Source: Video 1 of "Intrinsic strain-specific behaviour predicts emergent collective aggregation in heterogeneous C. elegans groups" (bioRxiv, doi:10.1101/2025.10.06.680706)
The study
The authors place groups of C. elegans on a small bacterial food patch, either all of one strain or two strains mixed, track every worm, and quantify speed, turning, clustering and spacing. They also build a simulation model of the groups.

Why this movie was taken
It is a sample of the single-strain condition for N2, the laboratory reference strain. About 40 (±4) Day-1 adults were dispensed around a round patch of E. coli OP50 about 10 mm across; filming began once more than 30 had reached the food. N2 carries a red fluorescent marker in the pharyngeal muscle, so each red mark is the head region of a worm; the rest of the body (full length about 1 mm) is not labelled. Single panel, colour camera, recorded at 10 frames per second at about 19 °C. The label reads "Speed 10x, N2", so playback is sped up tenfold; no clock or scale bar is seen in the frames supplied.

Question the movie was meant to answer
How do N2 worms move and distribute themselves relative to one another on a food patch when all group members are N2?

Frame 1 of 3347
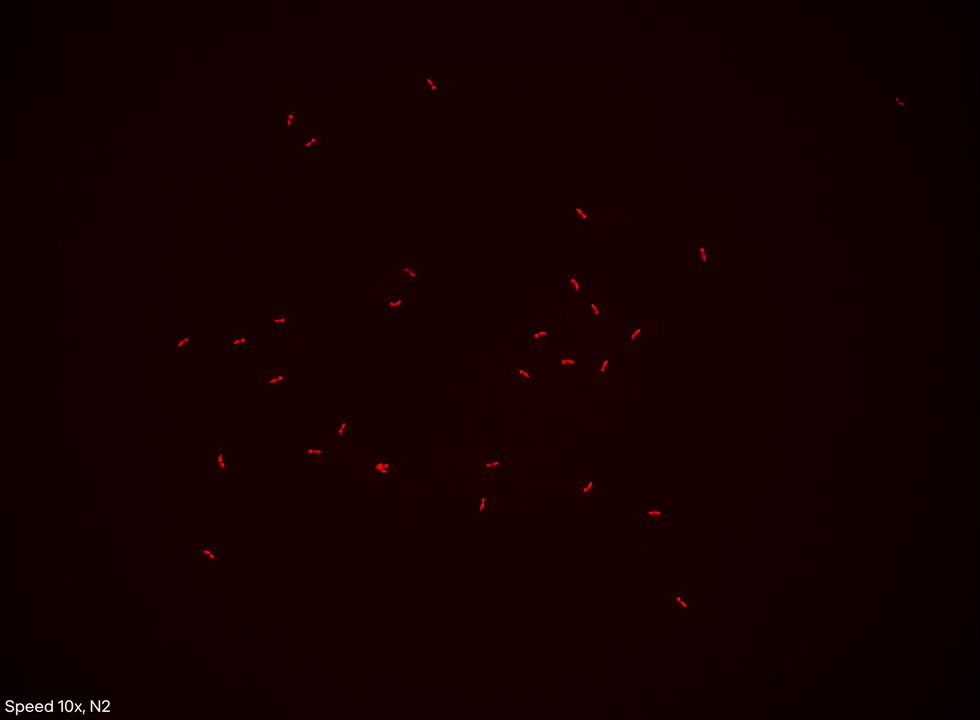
Each worm in this group is a self-propelled forager that crawls by body undulation while its pharynx pumps in E. coli. The marker lights only the pharyngeal muscle, so each short rod, in places visibly two-lobed like the pharynx with its two bulbs, is one head, and a dark body of about 1 mm trails unseen behind it. Worms can therefore touch along their bodies even where their heads look well apart.

From other work, N2 carries a high-activity form of the neuropeptide receptor NPR-1, which damps the RMG hub circuit that integrates oxygen and pheromone cues. On food, N2 worms usually slow down, partly through dopamine signalling, alternate between local dwelling and roaming, and feed mostly alone, whereas low-NPR-1 strains clump, often at the patch border. The movie asks what spacing and movement arise when every neighbour is N2.

At the start the group is dispersed: roughly 30 heads are visible, mostly separate and pointing in varied directions, with a looser gathering of about eight near the middle. Only one spot holds overlapping heads, probably two or three worms in contact. The food edge is not visible, so I can't say who is on the lawn, and one frame cannot separate chance crossing from attraction, or show speed.

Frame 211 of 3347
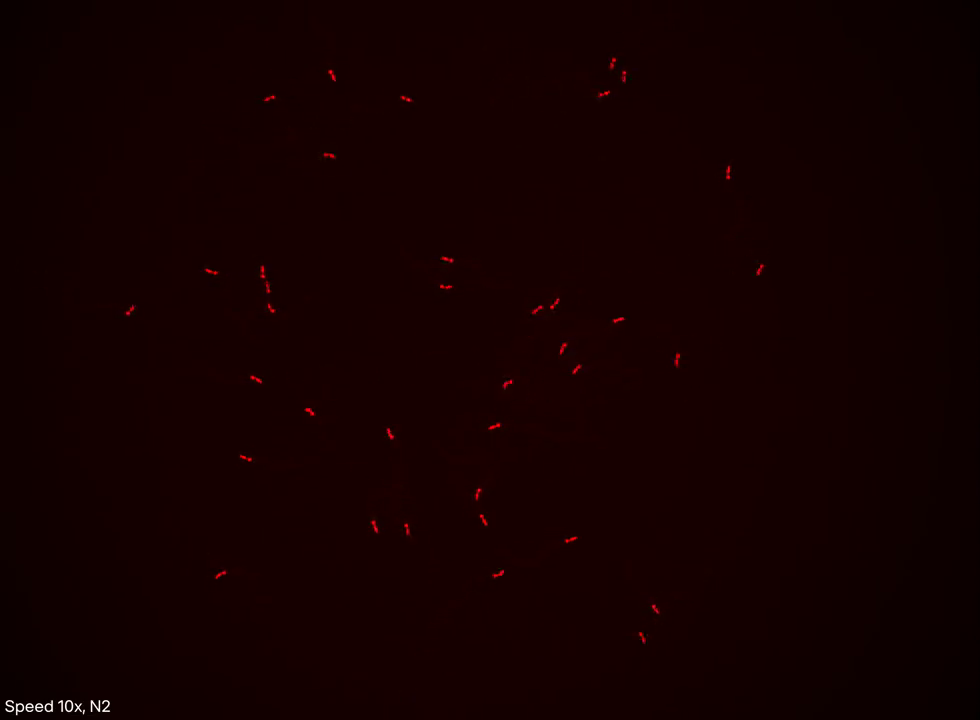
The N2 worms are still foraging largely as individuals, and their contacts stay small. The overlapping heads present at the start soon separated. Another tight knot then formed on one flank of the group and loosened in turn, leaving three heads in a short file that lingered there, so this group is making some brief contacts without building a clump.

More worms have joined: about 37 heads are visible, up from about 30, after stragglers appeared at the margins. The heads now fill a roughly circular area, which may trace the food patch.

Early on, worms moved so far between views that few could be matched. Later, several barely shifted, including the file of three and a pair toward the opposite side, while others kept travelling. This mixture probably reflects food-evoked slowing and dwelling, consistent with dopamine and serotonin signalling and with high NPR-1 activity in other work, but neither pathway is measured here. Neighbours lingering together could be attracted to each other or simply feeding in the same place.

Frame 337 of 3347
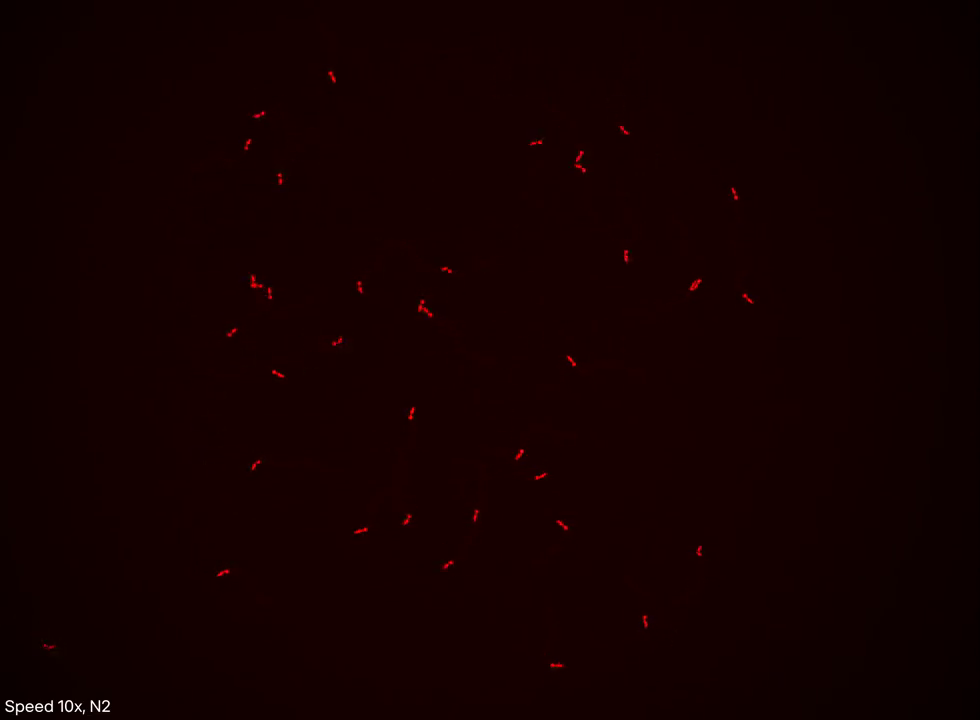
The N2 group keeps turning over its contacts without building them into a clump. About 37 heads remain, spread across the same broad area. The trio near the upper margin disperses, and two heads that touch on the opposite flank separate again, while new pairs form near the centre, near the upper margin and on the far flank. Worms that cross paths probably mostly move on, though two of the new pairs are too recent to judge.

The file of three is the exception: three heads stay there throughout, rearranging into a touching pair plus a neighbour. This looks more like local feeding or lingering contact than a crossing, but attraction is not shown.

Several solitary worms also barely travel yet reorient their heads, as expected of dwelling worms that feed with head sweeps and short reversals. Others relocate freely, so slow and travelling worms still coexist. One faint head now sits far outside the group, arriving or leaving.

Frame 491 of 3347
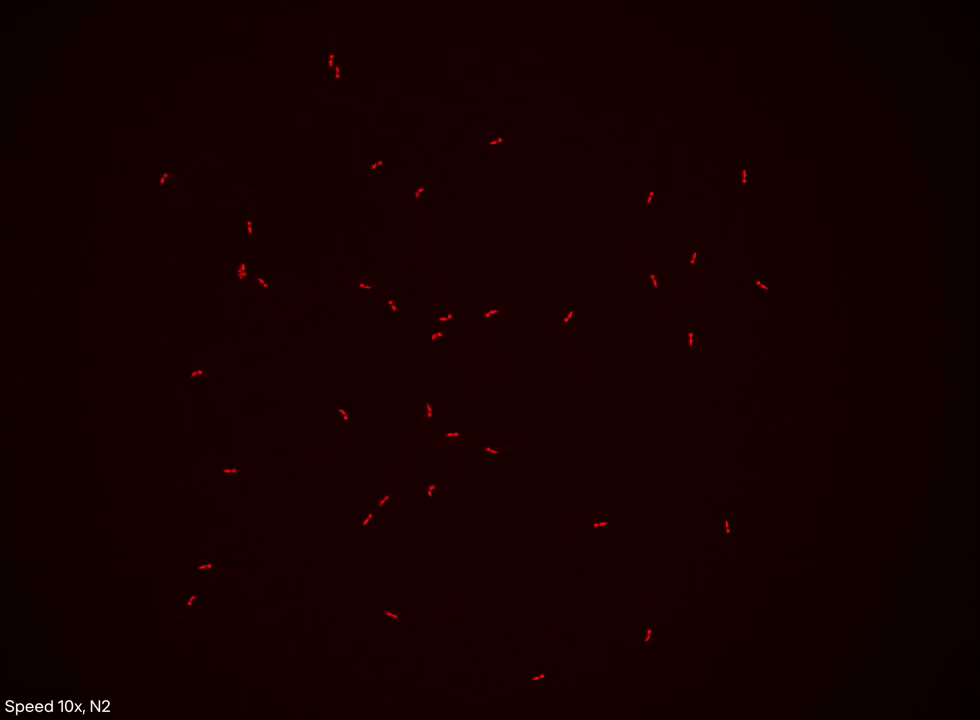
The N2 worms keep making and dissolving contacts, and still build no lasting clump. The pairs that had just formed near the centre, near the upper margin and on the far flank all come apart, so they look more like passing encounters than stable associations. The faint outlier was arriving: it moves inward and then stays beside another worm at the group's edge.

Some company lasts longer. The spot that held the file of three briefly gathers about five heads, then thins to a tight knot of two or perhaps three with one neighbour beside it. At the upper margin, a resident worm is joined by a second and the two remain close. Heads shift and reorient within both gatherings, as expected if dwelling worms share a grazing site, although weak attraction or local bacterial density could also hold them there.

About 38 heads remain. Several marginal worms barely travel while many central ones relocate, perhaps reflecting thicker food near the edge, but the bacteria are unseen.

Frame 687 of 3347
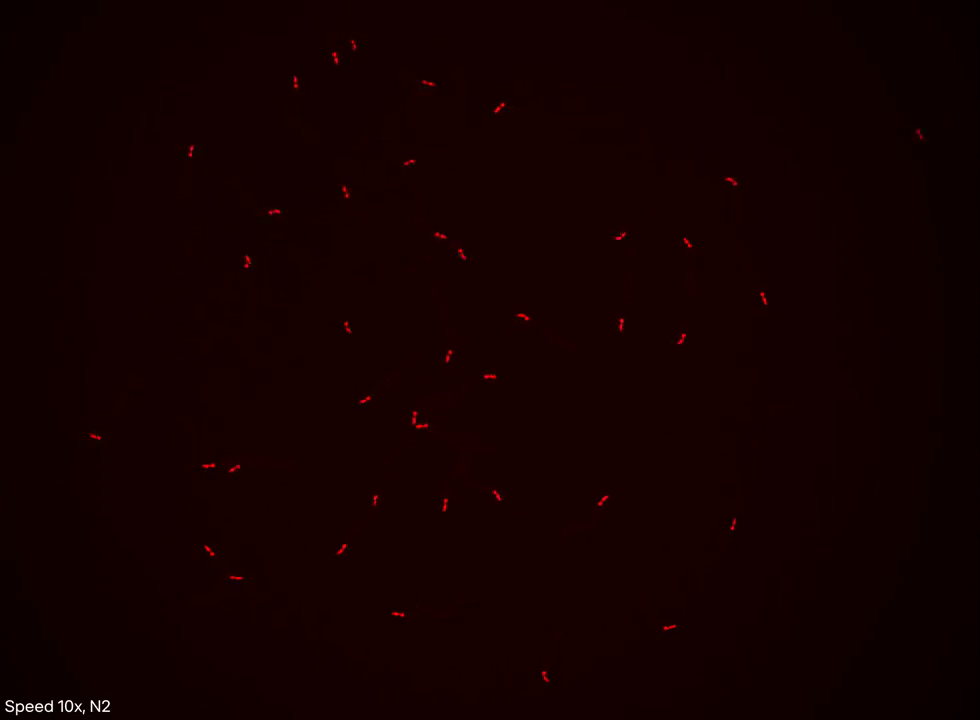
The N2 group is now moving at its slowest so far, and it has lost its longest-lasting gathering. Heads shift at about half the pace of the opening frames, and roughly four in ten are nearly stationary, up from two in ten, as expected when worms settle into food-evoked dwelling. Solitary worms are at least as slow as crowded ones, so company is not needed to slow them.

The tight knot first opens into two adjoining heads with a third drifting off. The two then separate, leaving a single head near that site. This weakens strong mutual attraction as its cause, and shows the site does not hold worms indefinitely.

Company is reshuffled elsewhere. The upper-margin pair parts, but the worm that stays is joined by another, with a third close by. Near the centre, several wandering heads converge, and two end up touching. At the flank, two neighbours remain close while reorienting, probably grazing locally.

About 40 heads are visible. One worm moves steadily outward past the group, perhaps leaving the food, and another has appeared far outside the opposite flank, probably a late arrival.

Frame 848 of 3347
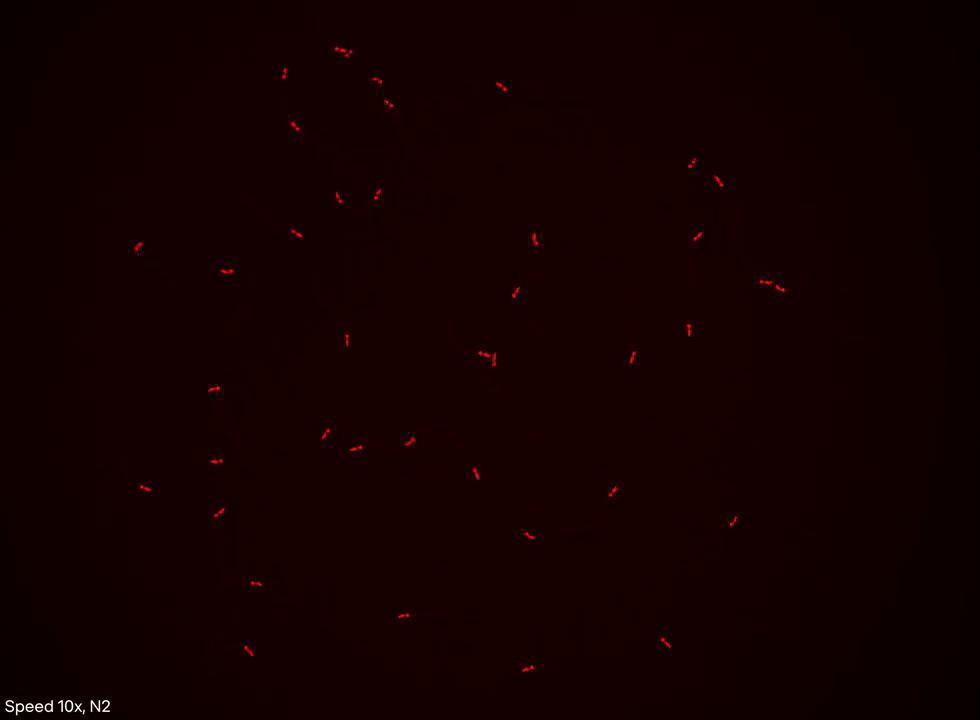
The N2 group stays dispersed at about 40 heads, with contacts still forming and dissolving. The late arrival crawls inward and meets a worm at the group's edge, and the two heads stay adjacent to the end. An earlier newcomer also stopped beside an edge worm. Probably both slowed on reaching food already being grazed, though attraction to a neighbour would look the same.

I suggested that a worm on the opposite side might be leaving; instead it turns back and then barely travels, as a worm retained by the food would.

Durations of company vary widely. The trio at the upper margin lasts throughout, its closest two ending in contact. The flank pair touches, overlaps and finally parts, while a pair lower down forms and breaks up sooner. Near the centre, contact is repeatedly made and lost.

One solitary worm well inside the group hardly travels while neighbours pass, so dwelling requires neither company nor a marginal position. That weakens my suggestion that thicker edge food explains where worms slow.

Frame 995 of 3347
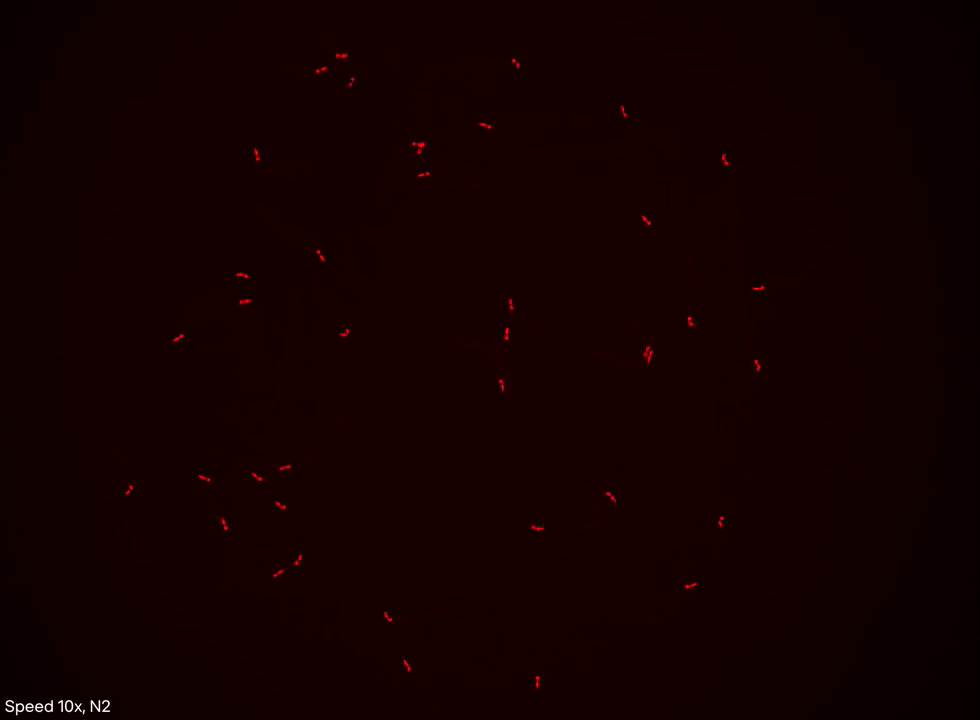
The N2 group still crowds locally without clumping, at about 40 heads, but it is quickening again: typical head pace rises by about half over the previous interval, and nearly stationary heads fall from about four in ten to under three. Worms are probably switching from dwelling to roaming, though what drives the switch is not shown.

Near one lower flank, a tight knot of two or three heads forms and soon opens, leaving seven or so heads loosely spaced. Their unseen bodies may still touch, but the heads do not stay bunched, suggesting any mutual attraction is weak.

The late arrival did not keep its companion: the two heads drift apart while one worm stays near the margin. Slowing on food therefore explains its stop better than lasting attraction. The upper-margin gathering persists as its membership loosens from about five to three, its closest heads repeatedly touching and parting. Nearby, three wanderers meet into a touching pair plus a neighbour, and on the opposite side two heads have just come to lie side by side; both are too recent to judge.

A solitary worm deep inside the group stays put throughout, as do several marginal worms, while others cross between them. Probably each worm switches between the two states largely on its own.

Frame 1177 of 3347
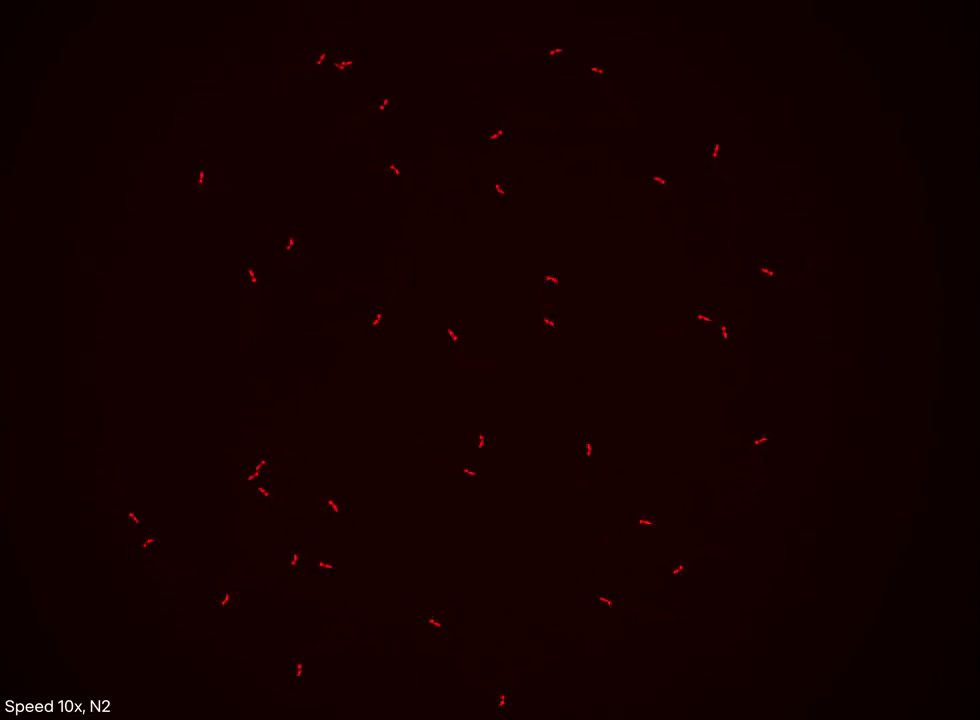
The N2 group still turns over most of its contacts faster than it can build a clump, and about 40 heads remain spread across the patch. Both encounters I left open prove transient. The two heads lying side by side part promptly, while the three wanderers stay bunched somewhat longer, rearrange and then scatter. Near the centre, another pair meets and separates. Contact alone evidently does not hold these worms, as expected if each mostly resumes its own crawl after a collision.

The upper-margin gathering is the exception: three heads remain there throughout. Two of them repeatedly overlap, part and lie side by side while the third stays within about half a body length, and they end as a touching pair plus that neighbour. Visitors pass without the company growing. A locally richer food spot would explain this, but so would weak mutual attraction. On the lower flank, the loose gathering rearranges until three heads draw close, two nearly touching, too recently to judge.

Several solitary marginal worms barely travel but reorient, so dwelling persists without close head-to-head company. Neither NPR-1 nor food-sensing activity is measured here.

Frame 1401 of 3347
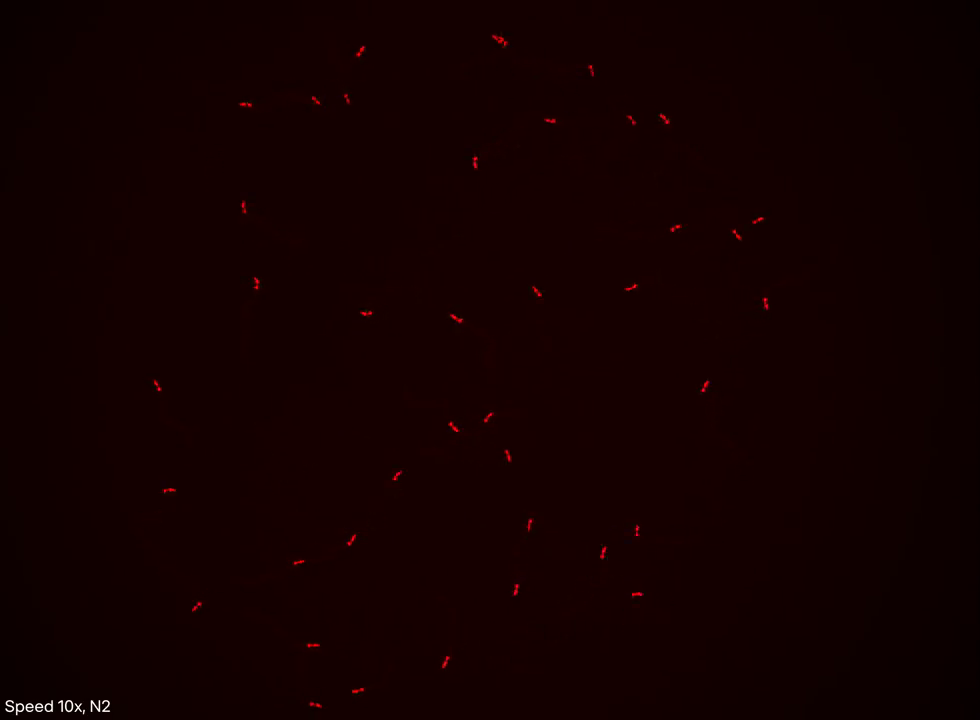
The N2 group has now dissolved both of the gatherings I left open, so neither a site nor a set of neighbours has held worms indefinitely. At the upper margin, the touching pair and its neighbour re-form contact once or twice, then spread out until four heads lie well apart. If locally rich food or weak attraction held them, the effect has faded, perhaps as they grazed or switched to roaming. The lower-flank trio opens quickly, a pair briefly lingers there, and then that spot empties.

Two central encounters, one side by side and one overlapping beside a third head, also break up promptly. Two neighbours on the opposite flank may be longer companions, touching and parting while staying close, though I can't be certain they are the same worms. A new overlapping pair at the upper margin is too recent to judge.

One solitary flank worm reorients without leaving throughout, while most others relocate. About 40 heads remain, so contacts are changing within a stable, dispersed group rather than worms leaving the area.

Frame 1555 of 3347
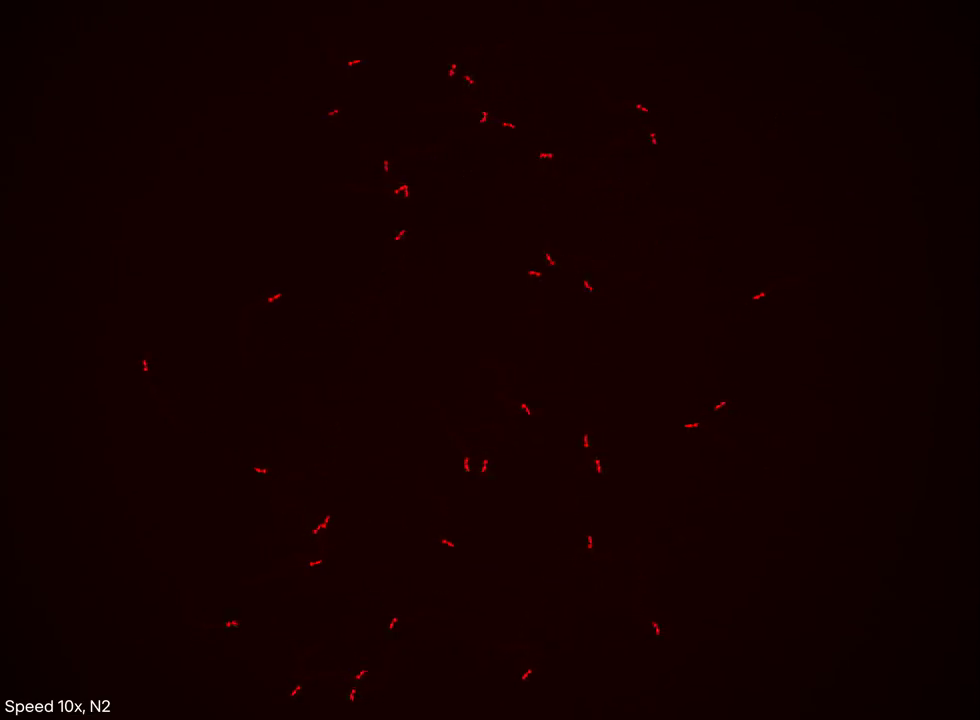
The N2 group still combines dwelling with rapid turnover of neighbours, and it has just lost a member from view, leaving about 39 heads. The longer companionship on the opposite flank ends this way: heads touch repeatedly there, a third briefly joins, then one worm crosses the group's outline, speeds up and crawls far beyond the upper flank until it passes out of view, and the spot empties. In other work, worms leave food from the roaming state with a short burst of speed (PMC10752585), which this departure resembles.

The pair I left open at the upper margin parts, but heads touch there again and end as four in a loose file. My suggestion that whatever draws worms to this margin had faded was therefore premature; renewed visits to good food or turning at the lawn edge could explain it without lasting attraction.

On the lower part of the flank, a tight trio opens into a file of four and scatters. Elsewhere, three lower-margin worms linger throughout as they reorient, probably grazing, while a solitary side-margin resident stays put as a visitor approaches and leaves.

Inward from the upper margin, four worms have just drawn together, two of them overlapping; this gathering is too recent to judge.

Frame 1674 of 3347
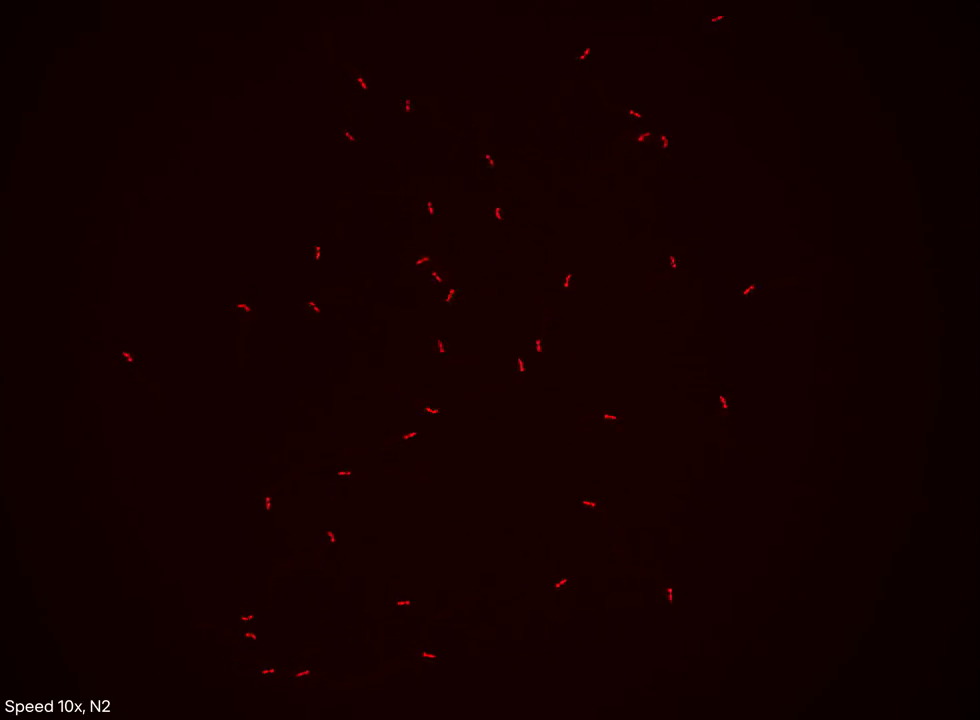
The N2 group still forms contacts without holding them, with 39 heads in view for most of the interval. The four-worm gathering I left open, inward from the upper margin, loosens into a file of three, regains brief contacts and then scatters. The upper-margin file also briefly tightens into a knot before spreading out. Near the centre a pair meets and parts within a short time, and three other heads now lie in a file nearby, too recently to judge.

Slow company persists mainly where worms are barely travelling. Toward the far end of the upper margin, two neighbours are joined by a third, and the three keep touching and parting. Along the lower margin, slow-moving heads gradually draw into a loose arc of four without bunching. They may be grazing along the unseen lawn edge, though weak attraction could also bring them together.

Several solitary flank worms reorient in place, so dwelling still needs no close head-to-head company. At the very end one head appears beyond the upper margin. It raises the count by one and no marginal worm has gone missing, so it is probably a worm coming back from outside, perhaps the one that left.

